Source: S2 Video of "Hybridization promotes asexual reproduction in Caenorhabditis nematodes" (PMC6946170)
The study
The authors mate two related nematode species that have separate females and males, C. nouraguensis and C. becei, in both directions. They examine the offspring by live imaging, fertility tests, genotyping, sequencing and staining, and compare them with offspring of matings within each species.

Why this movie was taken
It is a within-species reference for the between-species crosses. The embryos come from C. becei females of strain QG711, a wild isolate, mated to males of the same strain. Gravid females were cut open 24 h after the L4 larval stage, and the embryos were moved to fresh buffer and mounted on a 2% agarose pad under a sealed coverslip. Imaging is transmitted light (DIC, 60x oil lens) with no fluorescent marker, so grey levels show only optical relief. Single panel with several embryos in view. Z-stacks were taken every 3 min for 10 h; the file has 201 frames. No clock or scale bar is visible in the frames supplied.

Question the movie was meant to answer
What does each embryo from this within-strain mating do over the recording, and do all the embryos behave alike?

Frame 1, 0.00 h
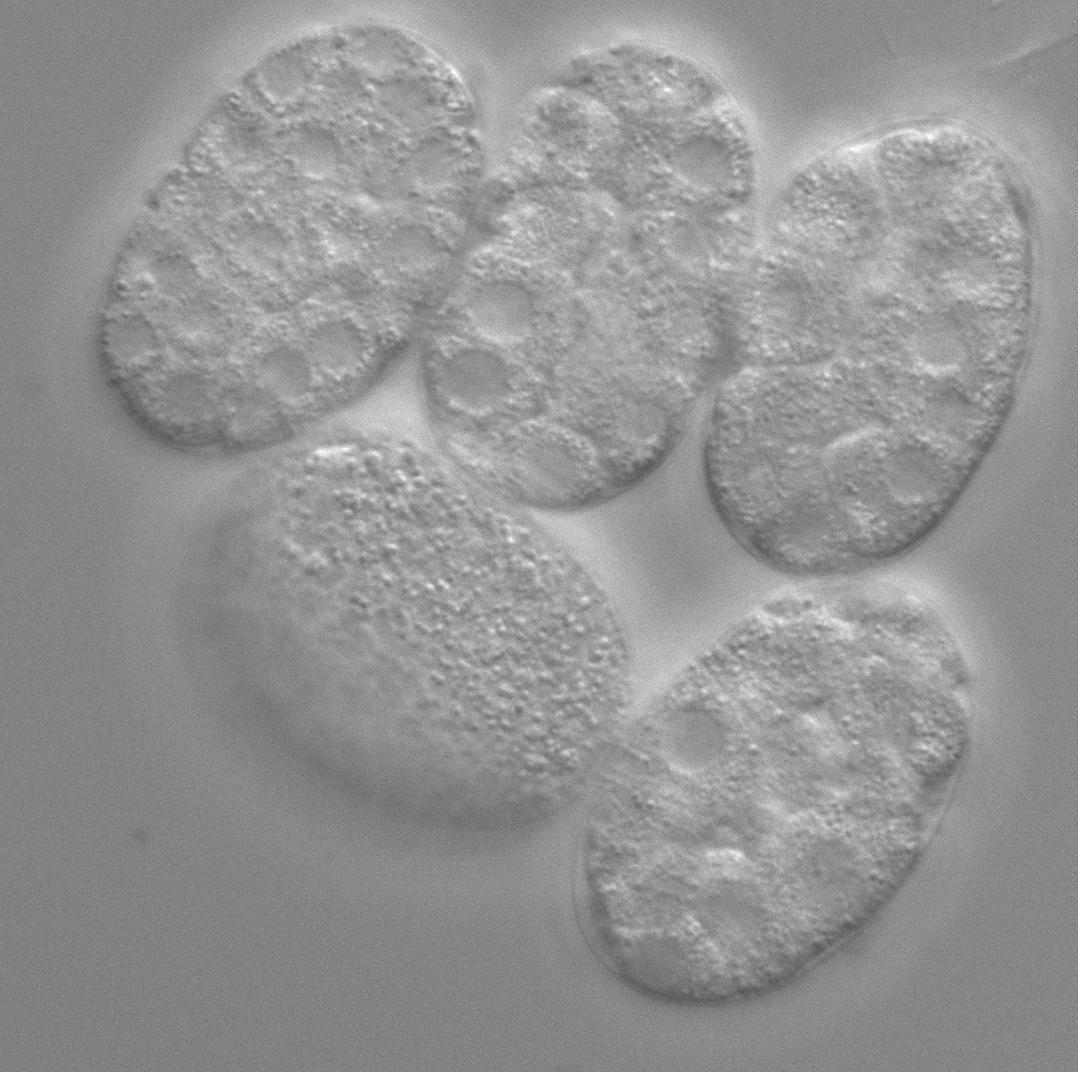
At least four of these five *C. becei* eggs contain a zygote's dividing descendants, cleaving inside a transparent eggshell on maternal yolk and stored RNA and protein. In *C. elegans*, and probably here, asymmetric cleavages set up founder lineages, gastrulation moves gut, germline and mesoderm precursors inward, and the epidermis then encloses the embryo and squeezes it into a worm that twitches and hatches. Later steps increasingly depend on the embryo's own transcription, so maternal and paternal genomes must work together. Here both come from one strain, and the movie asks how reliably such embryos complete this programme, as the baseline for hybrids.

All four readable embryos are in early cleavage, with no body form yet. Their nuclei appear as smooth discs because they exclude the yolk granules that roughen the cytoplasm. The embryos are not synchronous: the upper left one has more, smaller nuclei in this plane, probably a few dozen cells in all, while its neighbours have fewer, larger blastomeres, as expected for eggs taken from females at different times after fertilization. A clear, elongated zone in one cell of the middle embryo may be a mitotic spindle. The fifth egg shows only its granular surface, since it lies at a different depth, so its stage, and whether it is dividing at all, cannot be judged.

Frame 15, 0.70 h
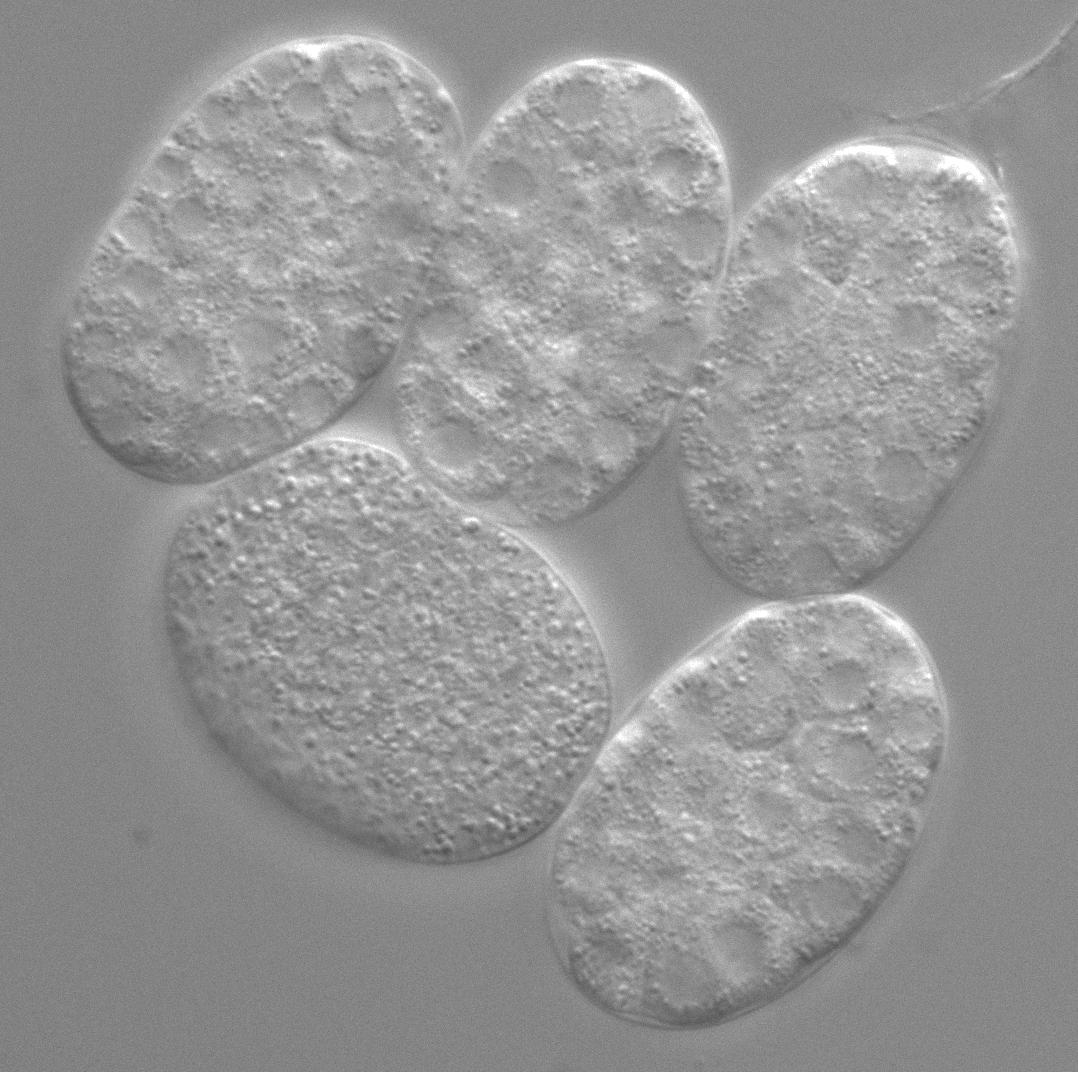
The four cleaving embryos keep dividing without growing, splitting a fixed volume of egg cytoplasm into smaller cells. The change is clearest in the right-hand embryo: large blastomeres with a few big nuclei separate along deep clefts at about 0.25 h, and by 0.45 h many smaller nuclei fill the same plane. The lower right embryo follows a similar course. In *C. elegans*, early cycles last tens of minutes, so 42 min would allow one or two rounds per lineage. Notches between bulging cells flatten and the embryos' outlines become smooth, probably because smaller, adhering cells pack more evenly against the eggshell. Gastrulation may be under way, but no cell can be followed inward here.

The fifth embryo now has a sharp outline yet remains uniformly granular, with no nucleus or cell boundary visible. My earlier explanation, depth alone, now looks less sufficient: it may be an unfertilized egg or an arrested embryo, though a plane grazing its surface could still hide nuclei.

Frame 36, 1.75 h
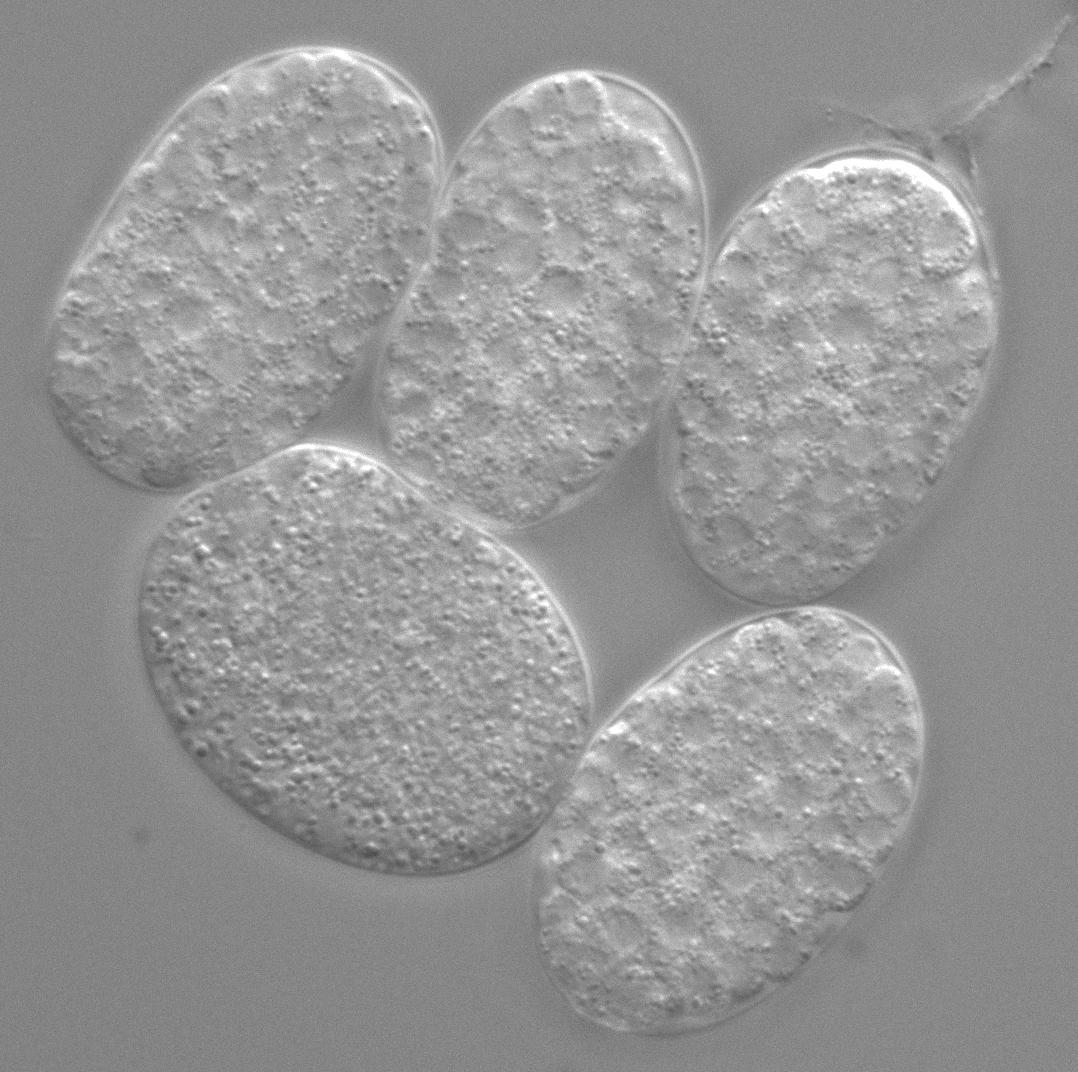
The four developing embryos are still in the proliferative phase, each packing more and smaller cells into an unchanging eggshell. Large nuclei seen at 0.70 h give way stepwise to many small ones, most plainly in the lower right embryo. The stage differences between embryos have become harder to see, though the upper left still looks among the most finely divided. Cell mass now stands clear of the shell in places, notably over the upper end of the right-hand embryo, probably because adhering cells compact and fluid fills the space. The smooth outline I described earlier was temporary: surface cells bulge again around 1.2–1.4 h, as they would when rounding to divide or shifting during gastrulation, which a single plane cannot distinguish.

The fifth object still shows no nuclei or cleavage after 1.75 h, so it may be an unfertilized oocyte or an embryo arrested near the one-cell stage. Its broad shape, fitted against its neighbours, does not decide between them. In the authors' *C. nouraguensis* movie, two uncleaved eggs look equally broad and granular, and the authors note that dissection and mounting arrest some embryos at about the one-cell stage.

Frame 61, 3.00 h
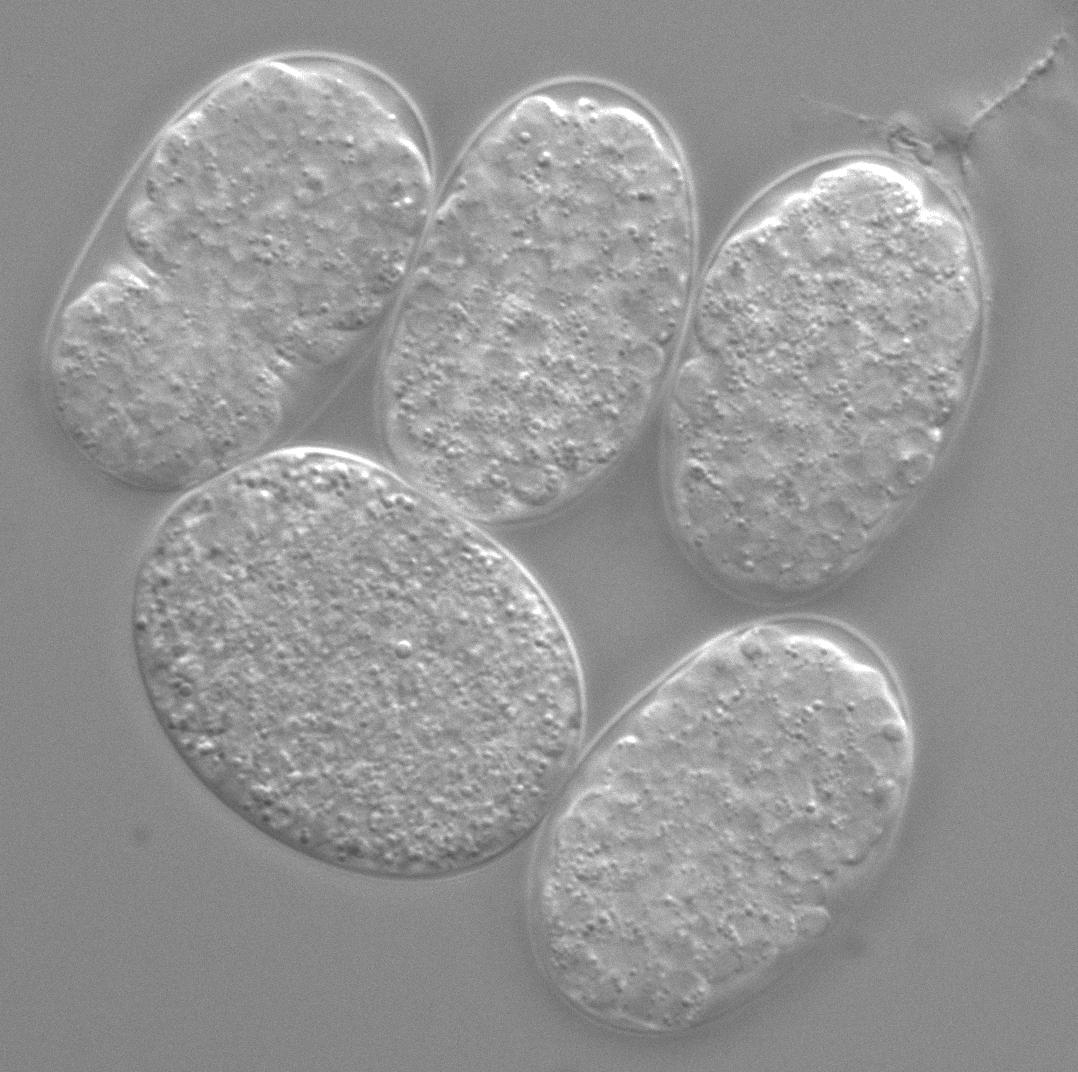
The upper left embryo has begun to shape its body, moving beyond proliferation ahead of the other three. Shallow indentations appear at about 2.6 h and deepen by 3.0 h into a waist between a broad and a narrower lobe, with fluid filling the space against the shell. In *C. elegans*, epidermal sheets spread over the embryo and seal ventrally, then contract through actomyosin as elongation starts. A similar process probably drives this change. Notches on both flanks would fit a dorsal or ventral view, since a side view of the bean stage usually shows one ventral indentation. No epidermal cell can be traced, so abnormal constriction remains possible until elongation follows.

The other three still have no waist, though their cells and nuclei are smaller and gaps beneath the shell have widened. Single rounded cells bulge from their flanks, perhaps dividing or moving during gastrulation. This lag is consistent with the upper left embryo's finer division at the start.

The fifth object remains uncleaved; a small clear vesicle now visible inside is not a convincing nucleus.

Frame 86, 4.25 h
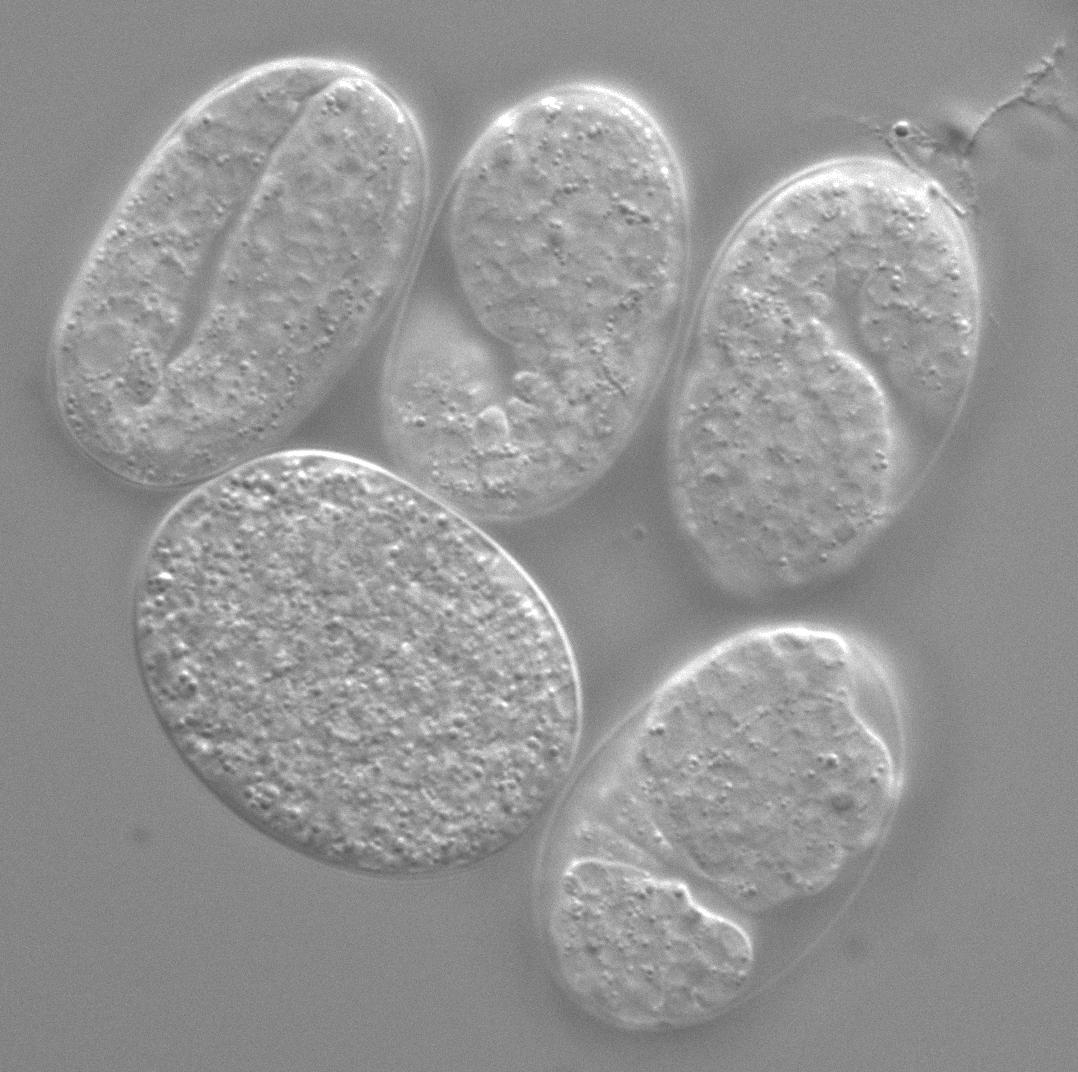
Epidermal morphogenesis is now under way in all four developing embryos, turning rounded cell masses into folded worms. The upper left one leads: its two-sided waist becomes a single cleft by 3.6 h, probably as the body turns onto its side, and its tail then extends alongside the head to roughly twofold by 4.25 h. This elongation makes the abnormal constriction I left open at 3.00 h unlikely. In *C. elegans*, actomyosin contraction, strongest in lateral epidermis, squeezes the body around its circumference, with actin bundles guiding the force; the same machinery probably acts here.

The middle and right-hand embryos indent on one flank from about 3.6–3.85 h and are now bending. Small rounded cells line the middle embryo's cleft, perhaps shed or not yet enclosed. The lower right embryo looks nearly split, but the leader looked similar at 3.4 h before elongating, so its lobes probably connect out of plane.

The fifth object remains uncleaved, which by itself does not separate an unfertilized oocyte from an arrested embryo.

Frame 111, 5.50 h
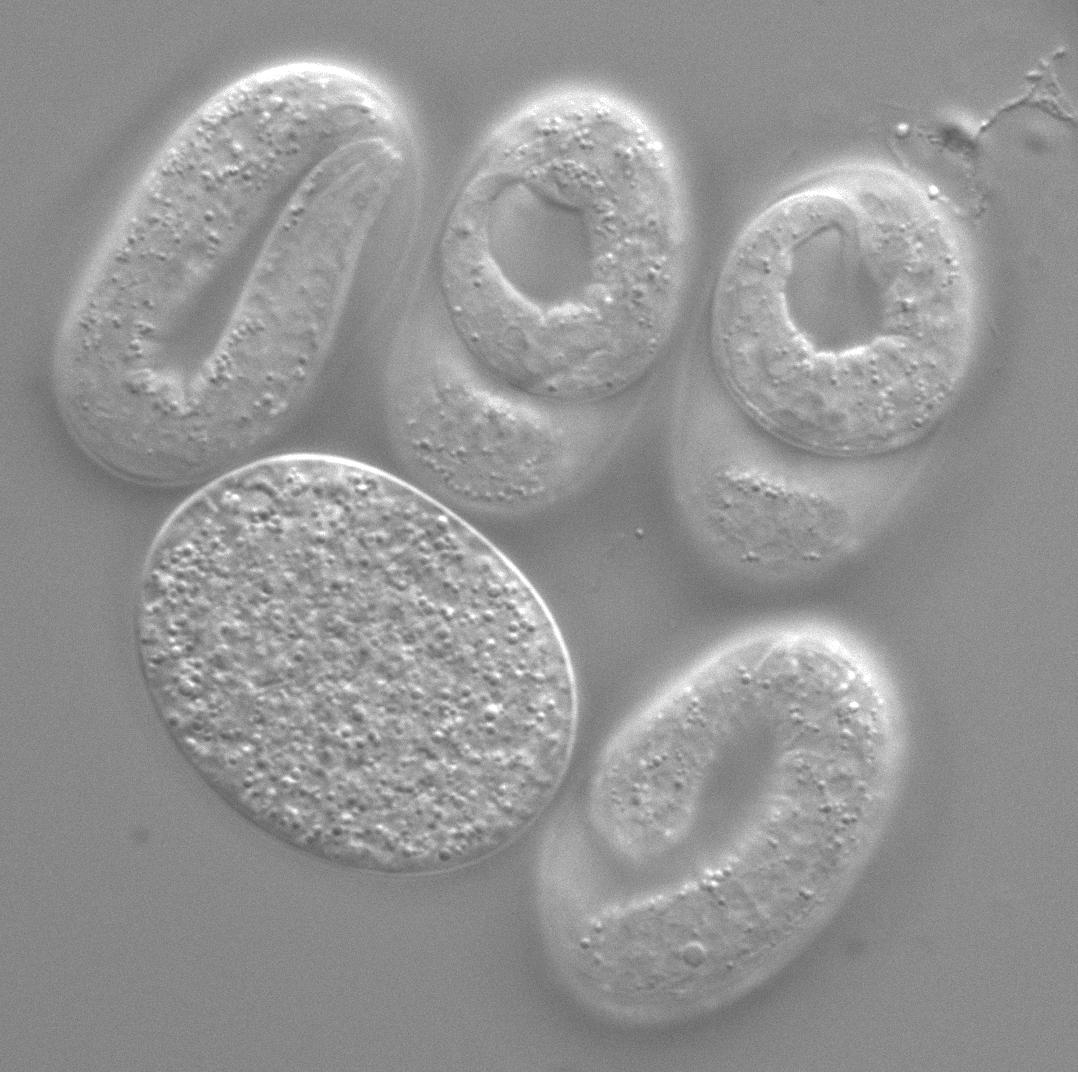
Muscle contraction has probably joined epidermal squeezing, as all four embryos lengthen past the early folds into thin worms that coil inside their shells. The upper left embryo, still leading, changes posture at every view from about 4.45 h, and by 5.1 h it shows a slim body with a sharply tapered tail. The middle and right-hand embryos re-fold repeatedly from about 4.65–4.9 h, and each now forms a loop with more body lying out of plane. Steady elongation alone would not reverse bends like this, so I read it as twitching, although single contractions are too fast to resolve here. In *C. elegans*, body-wall muscle begins to contract before twofold, and its pull on the epidermis is needed to elongate further.

The lower right embryo's lobes join by about 4.45–4.65 h, confirming they were connected, and it then elongates rapidly, still somewhat behind. All four therefore follow one programme with staggered timing. The fifth object remains uncleaved.

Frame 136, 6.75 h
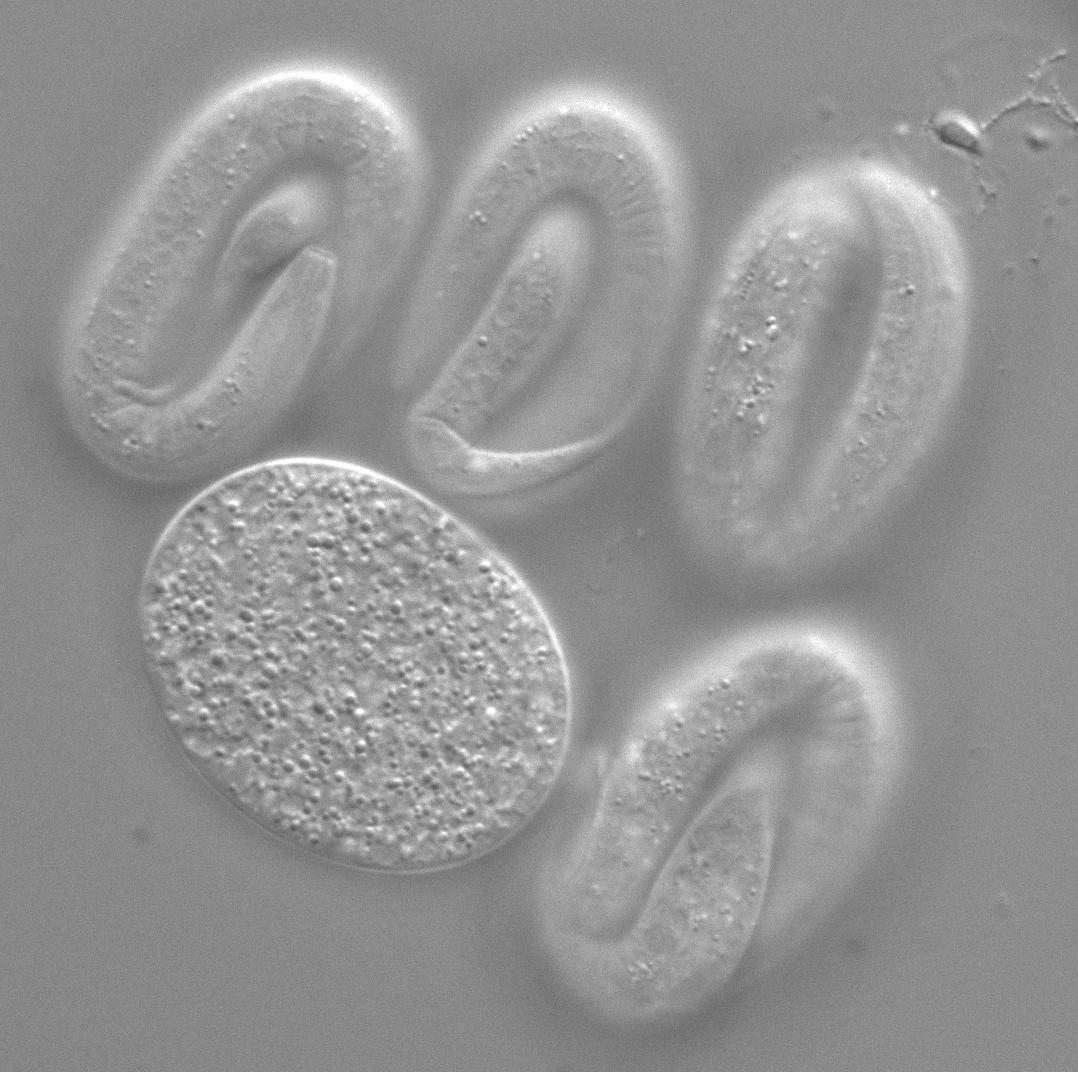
All four worms now use their body-wall muscles actively, rolling and re-folding inside their shells while they become slimmer and longer. Each shows a different arrangement at nearly every view: the middle and right-hand worms, both ring-like at 5.50 h, are tightly looped by 5.70 h and lie as long parallel limbs by 5.90 h. Separate views of body limbs and ends suggest about threefold length, although no worm can be traced whole in one plane. The middle worm now displays a thin, pointed tail, and the lower right one is no longer clearly behind.

Fine transverse lines appear at bends from about 6.1 h, clearest along the middle worm's curve at 6.75 h. They are probably wrinkles in the epidermis or its covering as bending compresses it; early cuticle annuli are another possibility. In *C. elegans*, the epidermis secretes cuticle late in elongation, fixing the worm's shape.

The fifth object remains uncleaved, but a fine outline now stands just outside its granular cytoplasm along one edge. This is probably an eggshell, which would favour a fertilized egg that arrested, although an oocyte's own surface coat cannot be excluded. None of the four worms has hatched.

